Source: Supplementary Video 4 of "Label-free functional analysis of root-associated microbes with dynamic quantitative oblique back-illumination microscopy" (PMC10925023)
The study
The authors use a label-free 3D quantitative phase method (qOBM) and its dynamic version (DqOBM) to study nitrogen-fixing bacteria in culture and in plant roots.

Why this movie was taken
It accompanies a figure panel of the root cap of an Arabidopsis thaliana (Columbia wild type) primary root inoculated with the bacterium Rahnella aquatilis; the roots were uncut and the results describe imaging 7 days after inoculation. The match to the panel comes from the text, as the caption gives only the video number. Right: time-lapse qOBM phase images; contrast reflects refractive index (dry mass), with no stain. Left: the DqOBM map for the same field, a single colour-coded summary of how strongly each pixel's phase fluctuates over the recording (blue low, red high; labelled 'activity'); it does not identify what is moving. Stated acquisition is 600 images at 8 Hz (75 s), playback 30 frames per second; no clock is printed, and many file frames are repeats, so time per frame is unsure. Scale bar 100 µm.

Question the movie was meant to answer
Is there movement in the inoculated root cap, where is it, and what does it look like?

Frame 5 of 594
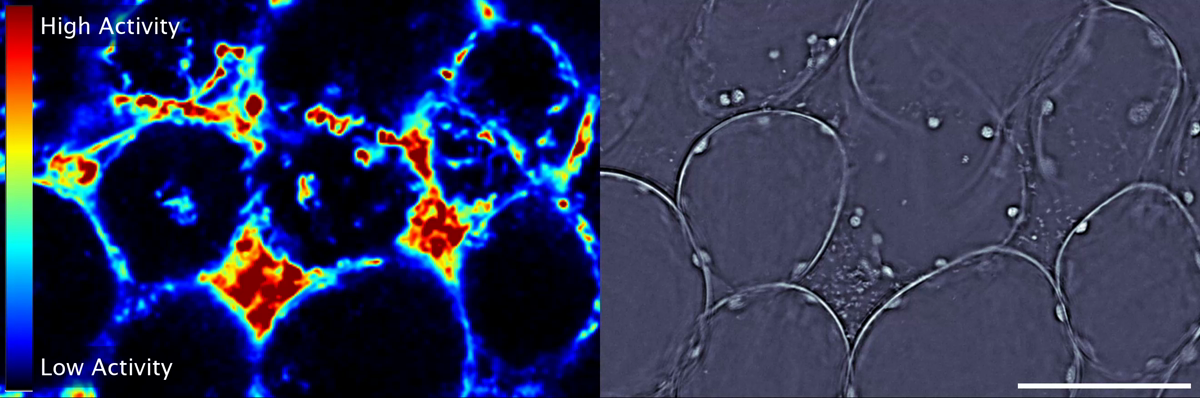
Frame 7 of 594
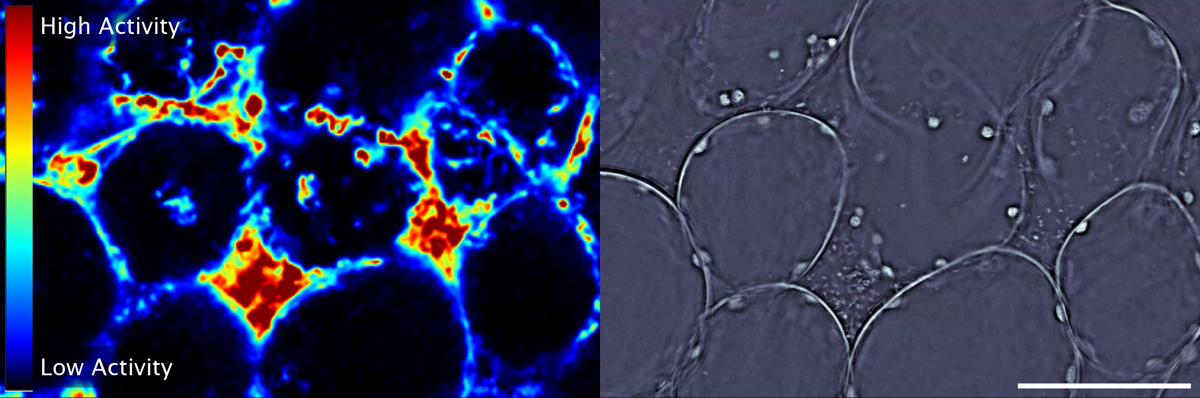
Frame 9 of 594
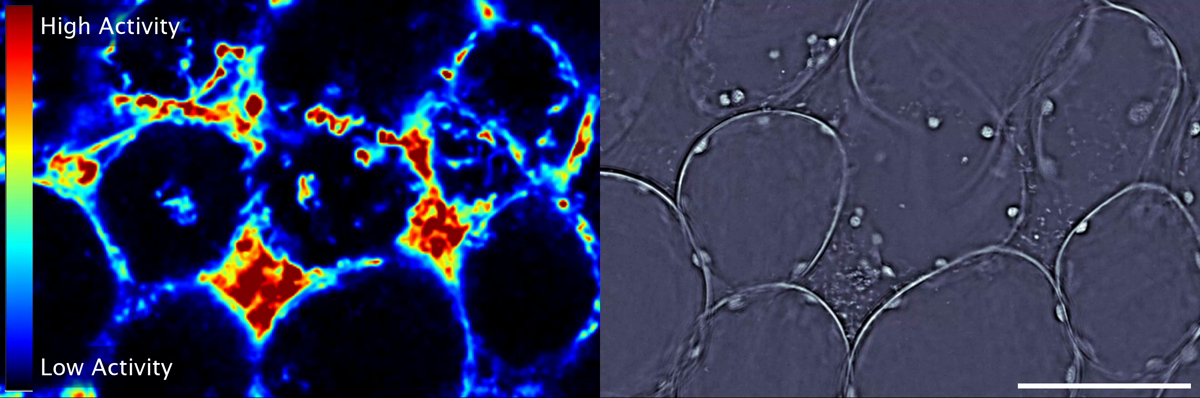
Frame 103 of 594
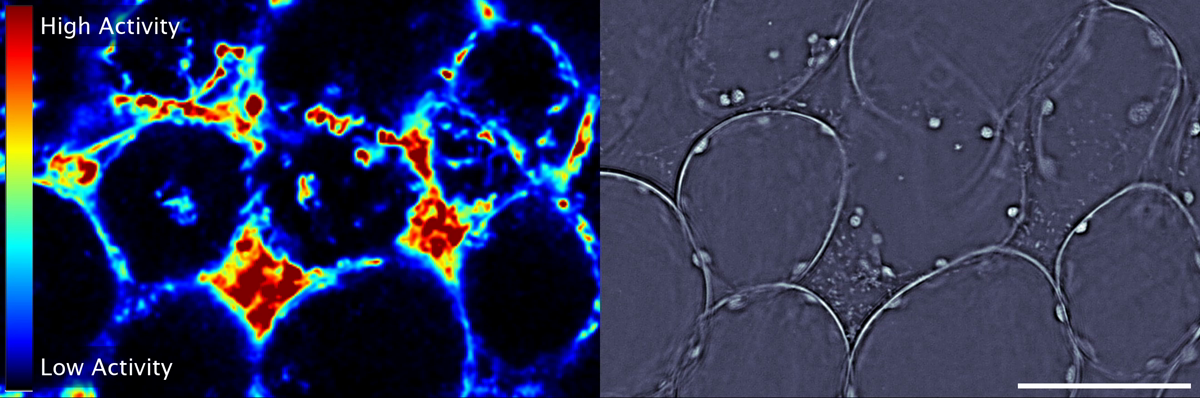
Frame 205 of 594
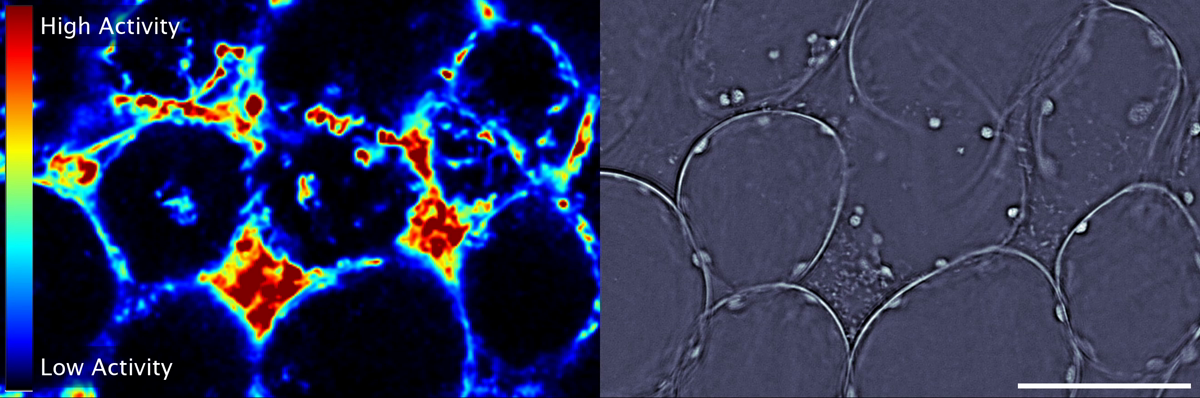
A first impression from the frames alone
One faint speck moves steadily along a narrow path, then backs down the same path. In nearly every sampled frame from 17 to 118 the speck moves the same way, toward the upper wall. It covers very roughly 19 µm along that axis and only a few µm sideways. If each frame is one exposure at 8 Hz, this is about 1.5 µm/s, with a typical step of 2-4 µm every 17 frames. Free diffusion of a micrometre-sized body would give about 1.3 µm along one axis in that time, and not always in the same direction. From about frame 135 to 185 the speck partly retraces the path. The earlier notes saw only endpoints and left Brownian wandering open; the run of same-direction steps argues for active or flow-driven transport. A narrow, reversible path with this slow speed could mean cargo on an unresolved transvacuolar strand, with actin as the track, or a slow convective cell in the vacuolar sap. If it is strand transport, the cell is alive and the speck is an organelle in cytoplasm, not a microbe in sap. Distances are my readings from the contact sheets.

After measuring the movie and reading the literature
A vacuole speck drifts while jiggling freely
In one large root cell, one tiny body climbs about 19 micrometres and comes part of the way back, but it jiggles sideways and tumbles like a free particle in watery fluid, so it is probably not cargo on a strand, and the climb is only marginally more than chance wandering would give.

What cannot be tested here comes first: no actin drug, membrane marker, bacterial stain or dead root goes with this field, so what the body is and what moves it are inferred. The finding is one speck in one cell.

The movement is real. Tracked in every frame, the speck climbs 19.5 µm toward the upper wall in frames 17-118, about 1.5 µm/s at 8 Hz, with 6 of 6 coarse steps the same way, then comes back about 7.5 µm by frame 205. Walls stay still and no repeated-frame cycle was found.

The stills could not show how it moves between samples. It jiggles as strongly sideways as forwards, with a diffusivity near 1 µm²/s, has no step-to-step memory, and its elongated outline turns over in about half a second. That is how a small free body behaves in watery fluid.

The same movie offers a comparison. My first set of strand-like tracks had been filtered by lateral spread, so I repeated it unfiltered. Of tracks travelling over 6 µm, 20 of 33 in the two regions with line-like paths have lateral diffusivity below 0.15 µm²/s; 0 of 12 in the two vacuole interiors do. The test thus picks out guided motion, but 8 of 15 such tracks in the right-hand cell are also loose, so it does not exclude a weakly held body. No line is visible along the path, and the return lies 2-3 µm aside over part of the way.

Is the climb more than wandering? Marginally. Random walks with the measured diffusivity match its best window in about 5% of cases, before allowing for choosing this speck. Against pure chance, a fixed-window test is stricter (0.04-0.7%), upward spread outgrows time, and a later speck in the same vacuole also exceeds Brownian motion (p=0.02), through one two-second stretch. That makes 2 of 12 vacuolar tracks, which chance gives about one time in eight, but 2 of 4 in this vacuole.

Brief sap flow therefore stays open. A second speck 45 µm away moves the same way and back, but only as far as its own diffusion allows, and the shared motion is not significant. Later tracks show no steady upward flow.

The paper maps the patch (Fig. 6M, Fig. S5) but does not discuss it. Jiggling bodies in vacuoles are already known, and similar particles have been read as bacteria in banana. The strand reading, and the inference from it that the cell is alive, is not supported.

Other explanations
1. Cargo on an unresolved transvacuolar strand (about 4%). Against: lateral D 1.0. My first list of strand tracks was filtered for lateral spread below 1.3 µm, which is partly circular; without that filter, tracks over 6 µm with lateral D below 0.15 are 14 of 18 in the upper-left strip and 6 of 15 in the right cell, at 0.44-4.1 µm/s. Against this test: 8 of 15 in the right cell have D of at least 0.5, so strand-like and free bodies coexist there and a loosely held body is not excluded. That the low-D tracks are strands is itself inferred from their line-like paths. No line is seen along the speck's path in the stretched median. For: its speed lies in the plant organelle range.
2. Slow sap flow as a contributor (about 30%). For: the non-Brownian excess in 2 of 4 tracks in this vacuole, and speck B, 45 µm away, moving the same way (-3.6, -4.1 µm) and back (+1.5, +2.1). Against: B's move is about its own diffusion (SD about 3.7 µm per axis); shared motion is not significant (y, 34-frame steps, r=0.74, 9% of shifted controls as high; x 7%); B itself is Brownian (p=0.80). No steady upward flow later at the same spot: frames 360-432 net +1.0 µm in y, frames 433-572 net -8.0 µm in 17 s.
3. Swimming bacterium (about 5%): no run persistence, mean speed only 1.5 µm/s. A non-swimming bacterium is not excluded and fits the size and tumbling (inference).
4. Stage drift, focus or repeated frames (under 2%).
5. Sedimentation or buoyancy (under 2%): expected about 0.05 µm/s for a 1 µm body, and the motion reverses (established physics).

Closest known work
Nearest: PMC3466136 (opened, passages): chloroplasts and mitochondrial aggregates in Brownian motion inside the vacuole of lace plant leaf cells, less often in healthy cells. Same: free bodies jiggling in sap. Left as new here: only the tracking numbers (D about 1 µm²/s, one 19 µm run) in an Arabidopsis root cell.
PMC4038436 (opened, passages): Brownian-like particles in banana cells read as endophytic bacteria, some intravacuolar, still moving in latrunculin B. Same microbe-or-inclusion ambiguity; persistence in latrunculin would not by itself separate the two.
PMC4591342 (opened, passages): organelles and an inert cytosolic tracer at mean 0.6-1.5 µm/s, MyoB compartment about 3 µm/s. Same speeds; those bodies are in cytoplasm.
PMC4690613 (opened, passages): tracer particles show flow in the Nitella vacuole. Precedent for sap flow, in giant cells streaming at over 50 µm/s.
PMC3953408, PMC4411111 (search abstracts only): mitochondria moving both ways on actin in Arabidopsis root hairs; vacuolar bulbs and strands.

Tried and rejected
Stage drift by registering four regions: rejected. Repeated frames by periodicity and parity: rejected; an odd-even lag pattern remains in the diamond region, perhaps overlapping raw exposures (guess), so D was taken at several lags. Shared motion with speck B against circular shifts: not significant. Static line along the path: none seen. Strand comparison first run with a circular filter, rerun without it: direction held, but right-cell tracks are mixed. Other measurements against plain free diffusion: one left-cell track (frames 502-572) is unusually elongated (aspect 4.70, p=0.02). The automatic linker lumps tracks in crowded bacterial pockets, where low p values were not used. Whether the later speck is the same body cannot be told.

